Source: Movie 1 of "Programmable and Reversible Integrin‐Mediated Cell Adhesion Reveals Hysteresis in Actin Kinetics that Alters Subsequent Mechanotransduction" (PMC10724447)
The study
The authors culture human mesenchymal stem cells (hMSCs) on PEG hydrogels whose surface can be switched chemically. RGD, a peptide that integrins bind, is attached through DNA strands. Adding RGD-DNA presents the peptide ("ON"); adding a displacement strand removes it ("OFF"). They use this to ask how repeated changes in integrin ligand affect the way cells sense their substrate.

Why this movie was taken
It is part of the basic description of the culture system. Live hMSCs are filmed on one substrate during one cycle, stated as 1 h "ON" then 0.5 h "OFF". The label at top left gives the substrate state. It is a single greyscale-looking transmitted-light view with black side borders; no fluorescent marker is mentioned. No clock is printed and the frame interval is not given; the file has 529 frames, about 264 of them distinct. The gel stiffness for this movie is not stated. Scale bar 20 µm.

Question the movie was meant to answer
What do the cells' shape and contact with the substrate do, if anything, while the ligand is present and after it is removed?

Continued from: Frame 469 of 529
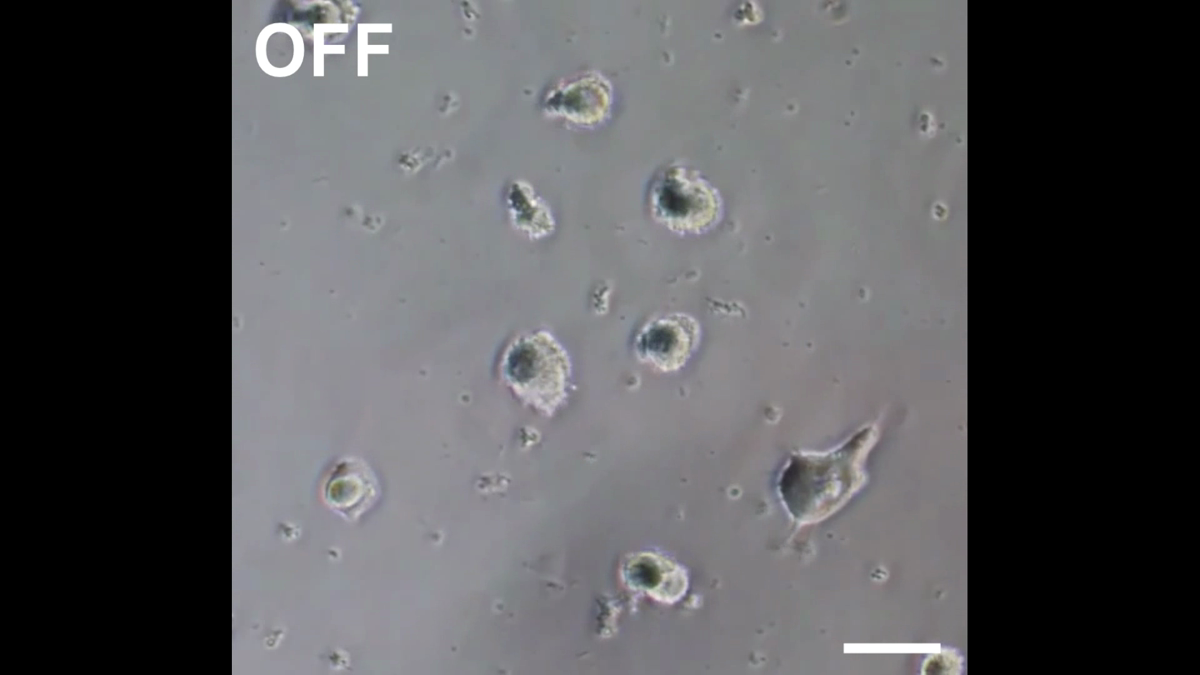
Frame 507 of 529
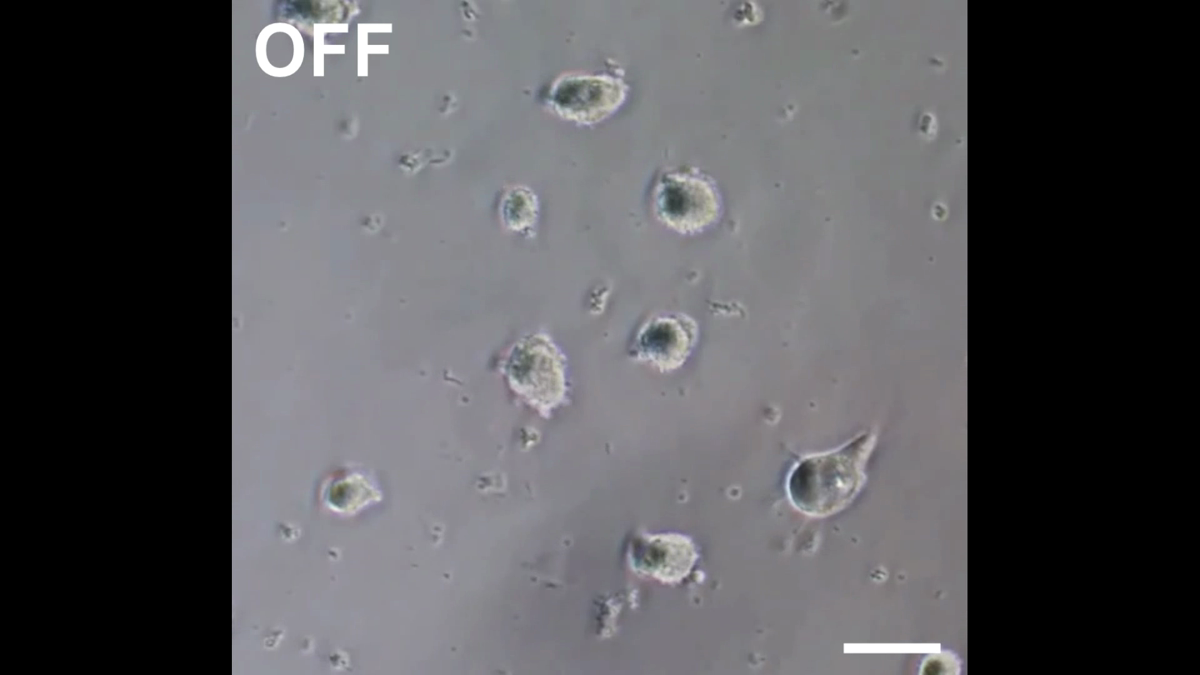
The former blebber is losing its lateral footholds, so tension probably now acts mainly between its rounded body and the long arm. Its angular flank and lower corner smooth progressively into a teardrop, leaving a fine strand at the upper corner, probably a retraction fibre. The arm tapers but keeps most of its reach, so its tip has probably stayed anchored. Residual ligand or cell-deposited matrix could explain that, and so could the DNA anchor strands themselves, since gels without RGD kept weak cell adhesion in earlier work [PMC9652405].

The lowest cell stretches into a capsule with small, short-lived bulges at one end, then shortens, turns and shifts about 4 µm from the granular clump. The lodged particle travels with it, so it is bound to the cell surface, while the clump stays on the gel. Uneven cortical contraction could move such a loosely held body, though fluid drift could contribute.

The topmost cell loses its teardrop shape, becoming oval with small bulges at one corner, while the lower-left cell gathers its slack rim into a short point. Rounding therefore does not mean mechanical rest: several cortices apparently remain active after anchorage weakens.

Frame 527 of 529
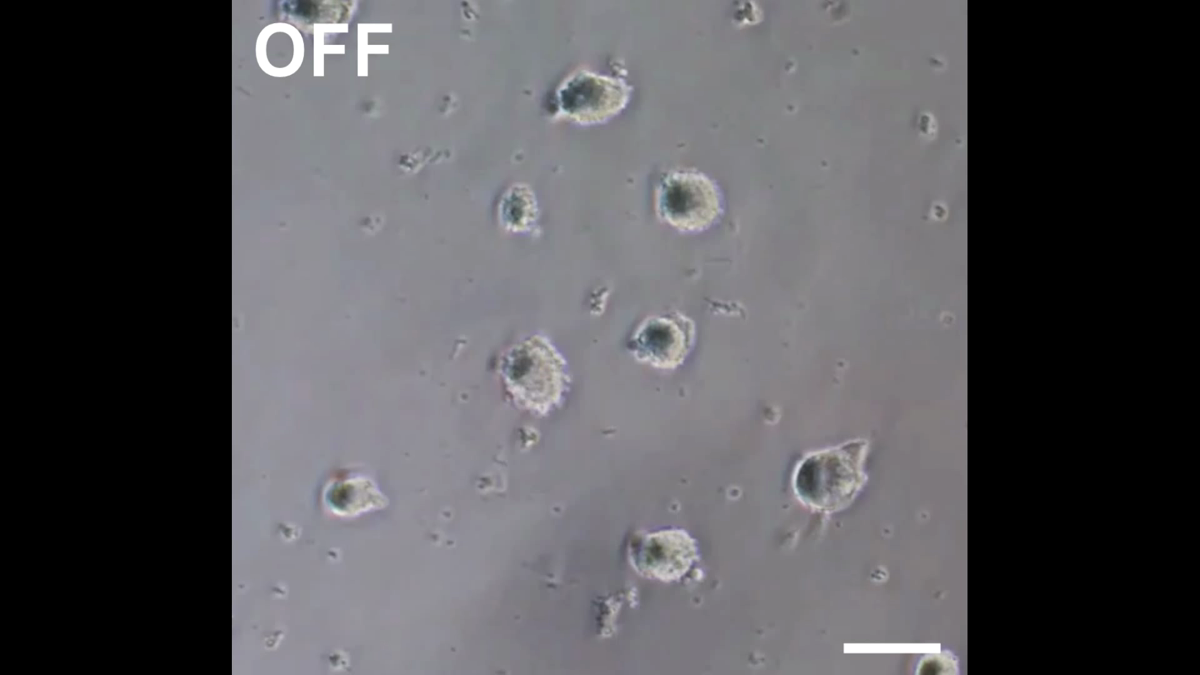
The former blebber is giving up the last long reach in the field, so the arm anchor I thought was lasting is now failing. Its arm first becomes angular, then shortens stepwise into a small triangular flap as the tip draws in about 2–3 µm and the far side of the body shifts slightly toward it. The strand at its upper corner disappears, while fine strands remain below the body, probably retraction fibres. Myosin tension has probably outlasted the few bonds opposing it.

The left middle cell absorbs its lower corner tag and becomes rounder but knobbly, suggesting a late local release. The second upper cell's small top bulges come and go before its outline smooths, and the topmost cell draws out a small point late, so their cortices probably remain active.

No cell respreads while OFF, and most stay near their original positions. Spreading therefore appears to depend on continued ligand presentation, although rounded cells may keep weak residual attachments.

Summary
These hMSCs spread by gripping presented RGD and round up once it is removed. Integrins probably couple RGD to actin, which pushes lamellae outward while myosin and cortical tension pull back. No clock is printed; if frames are evenly spaced over the stated 1.5 h, one file frame is about 10 s.

At frame 1 most cells are near-spherical. They begin spreading at different times, first at pointed anchors (frames 37–63), then around most of their edge (127, about 20 min). The largest cells exceed 30 µm by 155. Margins slow, from about 0.3 to 0.1 µm/min in the left middle cell, but creep outward until the switch; the second upper cell's lamella keeps near 0.3 µm/min to 315 as its opposite edge draws into a concave arc.

The label turns OFF at frame 350. Within about a minute the lowest cell's margin stops advancing, then creeps back. The right middle cell gathers from about 371 and others recoil at 381, roughly 5 min into OFF. Anchors fail in steps: the left middle cell collapses at 395–411, the lowest snaps in at 404 and the lower-left cell rounds by 435, about 14 min after the switch. The former blebber keeps an arm until about 527, while several rounded cells bleb. In earlier work on such gels switching took 10–20 min [PMC9652405], so this spread of release times may partly follow ligand loss.

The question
With ligand present, most cells flatten and extend broad, thin sheets (frames 1 to 350). After removal their edges first stall and creep back, then they retract, mostly to compact, rounded bodies, and none respreads (350 to 527). Edge advance responds almost at once; collapse of the cell lags by minutes and proceeds locally.

The movie answers the shape question clearly for this field. It answers contact only partly: projected area falls, but integrin bonds are not visible, and most rounded cells stay near their original places, so weak attachment may persist, as reported for these gels without RGD [PMC9652405]. One cycle without a control for strand or medium addition cannot prove that ligand loss alone caused retraction, nor show whether cells would spread again.

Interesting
1. Retraction has two phases. The lowest cell's margin creeps back about 2 µm over 5 min, speeds up, then jumps about 10 µm between two frames (350–404), as if load passed to ever fewer bonds. Confidence is good for the timing, moderate for the cause; test with traction imaging, labelled RGD-DNA and myosin inhibition.

2. Anchors release unevenly, even within one cell. The former blebber, late to spread, is last to let go, its arm outlasting its lower point (447–527). Residual RGD, weakly adhesive DNA strands or cell-deposited matrix could hold it. The timing is clear, the cause uncertain; image fluorescent RGD-DNA, paxillin and fibronectin together, and block matrix secretion.

3. Rounded cells do not fully regain their starting state. Many look knobbly or crinkled at 527 where they were smooth at frame 1. Other cells that round quickly store excess surface in bleb-like protrusions [PMC4807848], which probably applies here. I am moderately confident; stress is an alternative. Use a membrane dye, electron microscopy and viability staining.

4. The strand between the two upper cells snaps at one end and recoils (381–387), suggesting a tensed cell–cell tether. Such links could let one cell's release load its neighbour. Confidence is low, with one example; test with actin and cadherin labelling, laser cutting, and sparse versus paired cells.

